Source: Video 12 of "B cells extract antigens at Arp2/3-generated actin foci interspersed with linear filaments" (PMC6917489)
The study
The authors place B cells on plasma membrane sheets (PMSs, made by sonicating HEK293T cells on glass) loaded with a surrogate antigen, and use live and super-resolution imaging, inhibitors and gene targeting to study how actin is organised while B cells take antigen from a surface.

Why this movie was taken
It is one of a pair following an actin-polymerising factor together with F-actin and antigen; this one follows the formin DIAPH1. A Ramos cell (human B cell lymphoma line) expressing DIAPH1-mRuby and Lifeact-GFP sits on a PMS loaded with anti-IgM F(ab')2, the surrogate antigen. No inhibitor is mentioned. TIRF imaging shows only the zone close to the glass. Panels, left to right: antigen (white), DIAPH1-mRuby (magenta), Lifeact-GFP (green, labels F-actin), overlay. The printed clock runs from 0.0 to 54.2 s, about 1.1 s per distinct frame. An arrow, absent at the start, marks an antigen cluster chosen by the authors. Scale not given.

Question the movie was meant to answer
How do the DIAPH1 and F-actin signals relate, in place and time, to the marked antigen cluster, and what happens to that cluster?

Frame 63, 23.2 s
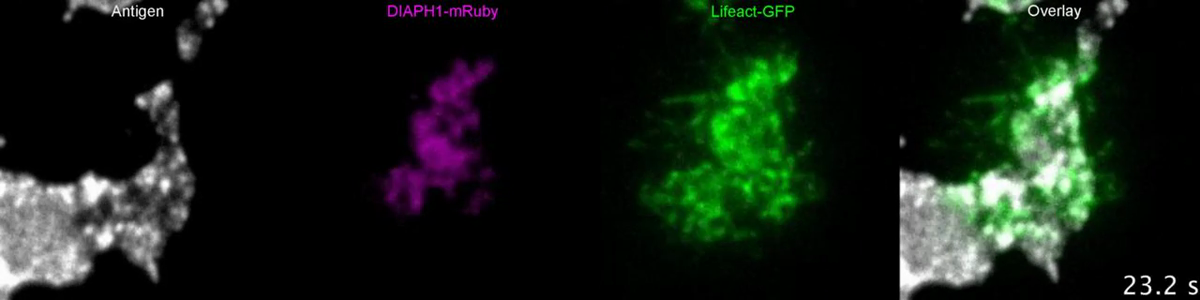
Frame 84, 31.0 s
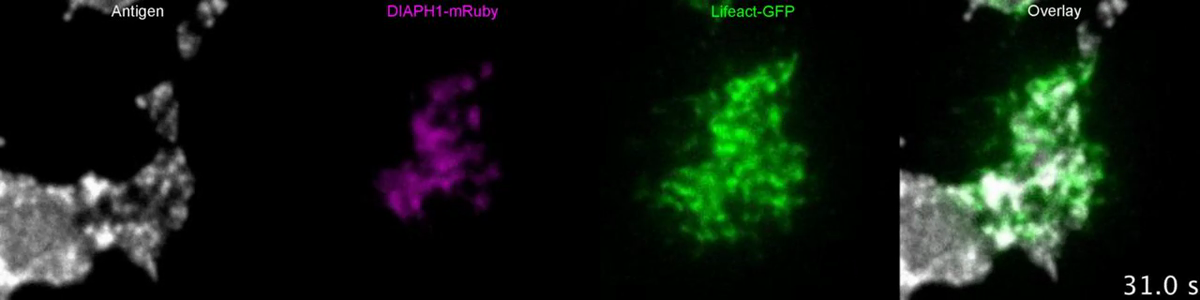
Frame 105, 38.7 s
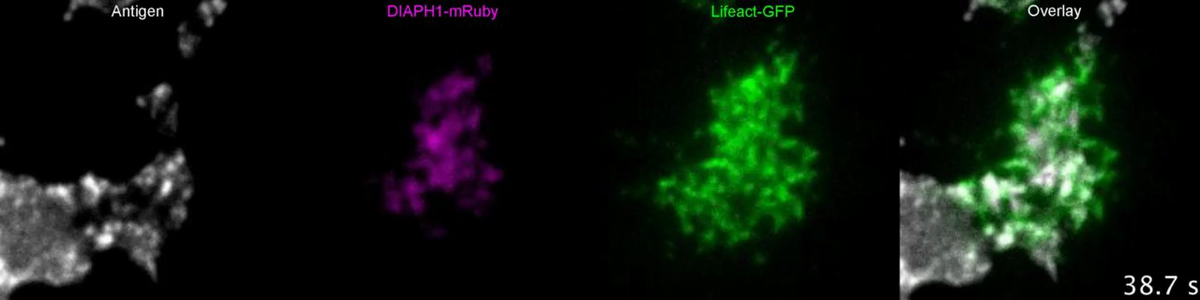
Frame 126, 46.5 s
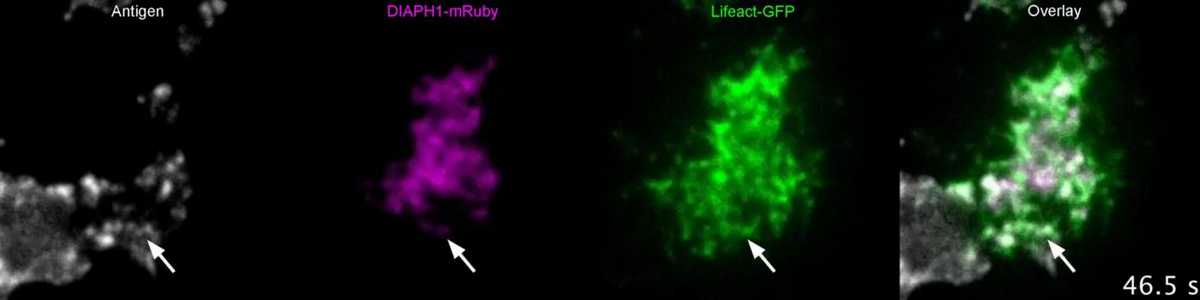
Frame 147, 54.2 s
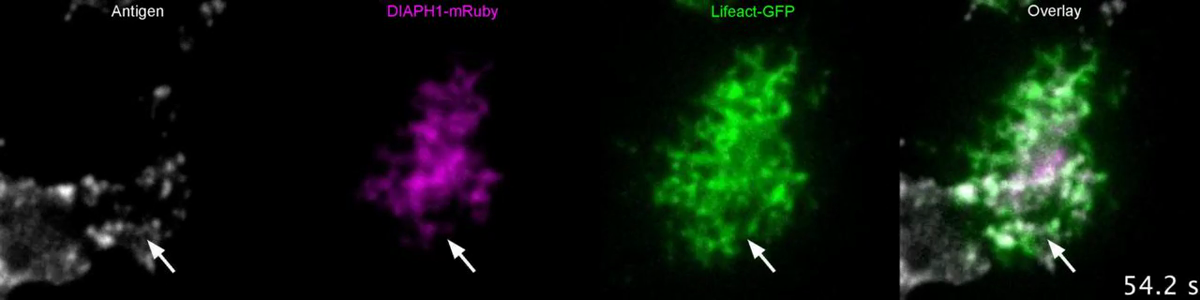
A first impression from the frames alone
The outermost edge clump gains antigen against bleaching while its neighbour fades selectively. Seen: the outermost clump is a loose ridge at 31.0 s. By about 32 to 33 s it condenses into a brighter, compact triangle although antigen elsewhere is fading. From about 43 s the inner clump, previously the brightest, dims to grey while the outer one stays bright, so their ranking reverses by 54.2 s. Bleaching at similar depth should preserve ranking. Inference: the cell gathers antigen into one site and removes, lifts or redistributes it from another. This unmarked pair may be a better uptake candidate than the marked cluster. At 31 to 35 s Lifeact shows curved strands in the lobe over this edge, so local actin dragging is plausible. Early saturation of the clumps and a sheet fold moving in the evanescent field are alternatives. The notes say only that clumps hold position.

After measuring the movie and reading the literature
Some antigen clumps brighten while the sheet fades
Under one B cell, 5 of 16 antigen clumps brighten relative to the bleaching sheet, most strongly one on the sheet's torn edge, but that clump's neighbour fades only about as much as bare sheet does, so no removal of antigen is shown.

B cells pull antigen off membrane sheets, so the question is whether a clump gains or loses antigen beyond what bleaching does. The first reader saw two neighbouring clumps on the sheet's free edge swap rank and read it as gathering at one and removal from the other.

Removal is not established. The inner clump fell from 151 to 51 grey levels where an affine bleaching model predicts about 60. Its deficit of -15 is just past the uncovered range, but plain sheet beside it shows -13, and it was partly saturated at the start. The swap is mostly the other clump's gain.

That gain is real. The outer clump, unsaturated at 31.0 s, rose from 134 to 178 by 34.3 s while the sheet dimmed. Its excess over intensity-matched uncovered sheet was +55 then and +71 at 54.2 s, where uncovered boxes vary by SD 2.6 and 5.2. Raw brightness fell back to 130 by 38.7 s, and another part of the clump gained after 45 s.

It is not unique. Of 16 clumps under this cell, 5 exceed every uncovered disc from 31.0 to 54.2 s; the outer one is strongest at the end, but two others lead at 37.6 s. From 11 to 31 s the inner clump was itself the largest gainer. Gains therefore come in episodes at several places.

The likeliest cause, inferred, is the cell bunching or folding the sheet. Local Lifeact rises modestly while DIAPH1 is almost absent, but the rate correlation is weak and no nearby loss balances the gain. With no lipid channel, gathered antigen cannot be told from folded membrane, or from sheet returning to the glass. In the DiI movie lipid alone brightens locally, and Figure 6 reports spots, ridges and tubules.

Other movies hold slower relatives. In Video 11, 2 of 16 clumps exceed the uncovered range; the authors' marked cluster rises from 0.31 to 2.0 times uncovered sheet, then falls to 0.58. A Video 2 edge ridge rises from 0.75 to 3.39 over minutes. The abrupt 3 s jump was not reproduced. Neither clump here is shown to be taken up, so the pair is not a better uptake example than the marked cluster.

The passages read describe sheet deformation, and DIAPH1 absent from clusters at extraction, but not this pair. Antigen coalescence (PMC6591008) and clustering linked to extraction (PMC12107191) are in print. This is one more case of a known kind; imaging lipid and unsaturated antigen together would decide between gathering and folding.

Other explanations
1. Folded or ridged membrane with no concentration of antigen per membrane area: about 35%, inside the best class. For: DiI lipid alone brightens locally. Against: nothing here, no lipid channel.
2. Sheet returning to the glass after lifting, or material entering the evanescent field: about 20%. For: the clump dipped from 147 to 134 at 28.8-29.9 s before rising and part of the gain reversed. Against: it ends at more than twice the expectation.
3. Bleaching, clipping, focus or lamp change: about 5% for the outer gain (uncovered boxes do not jump); about 75% for the inner fade.
4. Transfer from inner to outer clump: about 5%. Inner residual is -1.3 at the jump.
5. Uptake or lifting of inner antigen: about 15%. For: its deficit (-15) is slightly beyond the uncovered minimum. Against: adjacent sheet is at -12.8; saturation at 31 s hides its start level.

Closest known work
Nearest: PMC6917489 (source; passages and figures opened). Same cells and sheets, and actin-linked sheet deformations. Left as new: only that antigen signal at 5 of 16 clumps in one movie rises in separate episodes, including an abrupt one on a free edge.
PMC6591008 (passages opened): Arp2/3-dependent antigen coalescence on live APCs. Same: gathering. Differs: clusters travel to the centre; here the clump brightens in place.
PMC12107191 (passages opened): larger clusters extracted later, centralisation not required. Same: clustering linked to extraction. Differs: supported bilayers, DNA sensors.
PMC6599028 (passages opened): peripheral tangential forces, central actin protrusions extract antigen. Differs: gel, no sheet edge.
PMC5986709 (passages opened): myosin IIa aids extraction from such sheets; endpoint data.
Natkanski 2013: known only as cited by the source, not opened.

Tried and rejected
Uniqueness of the outer clump: rejected, 5 of 16 clumps gain. Selective inner loss: lookup with four reference times gives a modest deficit, matched by adjacent sheet. Donor region: not found; Lifeact lead: weak; edge retraction: none net. Video 11 short-lag events barely exceed its null (28.4 against 23.9), so a 3 s jump like this one was not reproduced there; only slower gains were. A first Video 11 box was on background and discarded. Video 11's low starting ratio may be exaggerated by black-level clipping, and its fastest rise is in the first 4.9 s. Areas with the drawn arrow were excluded.

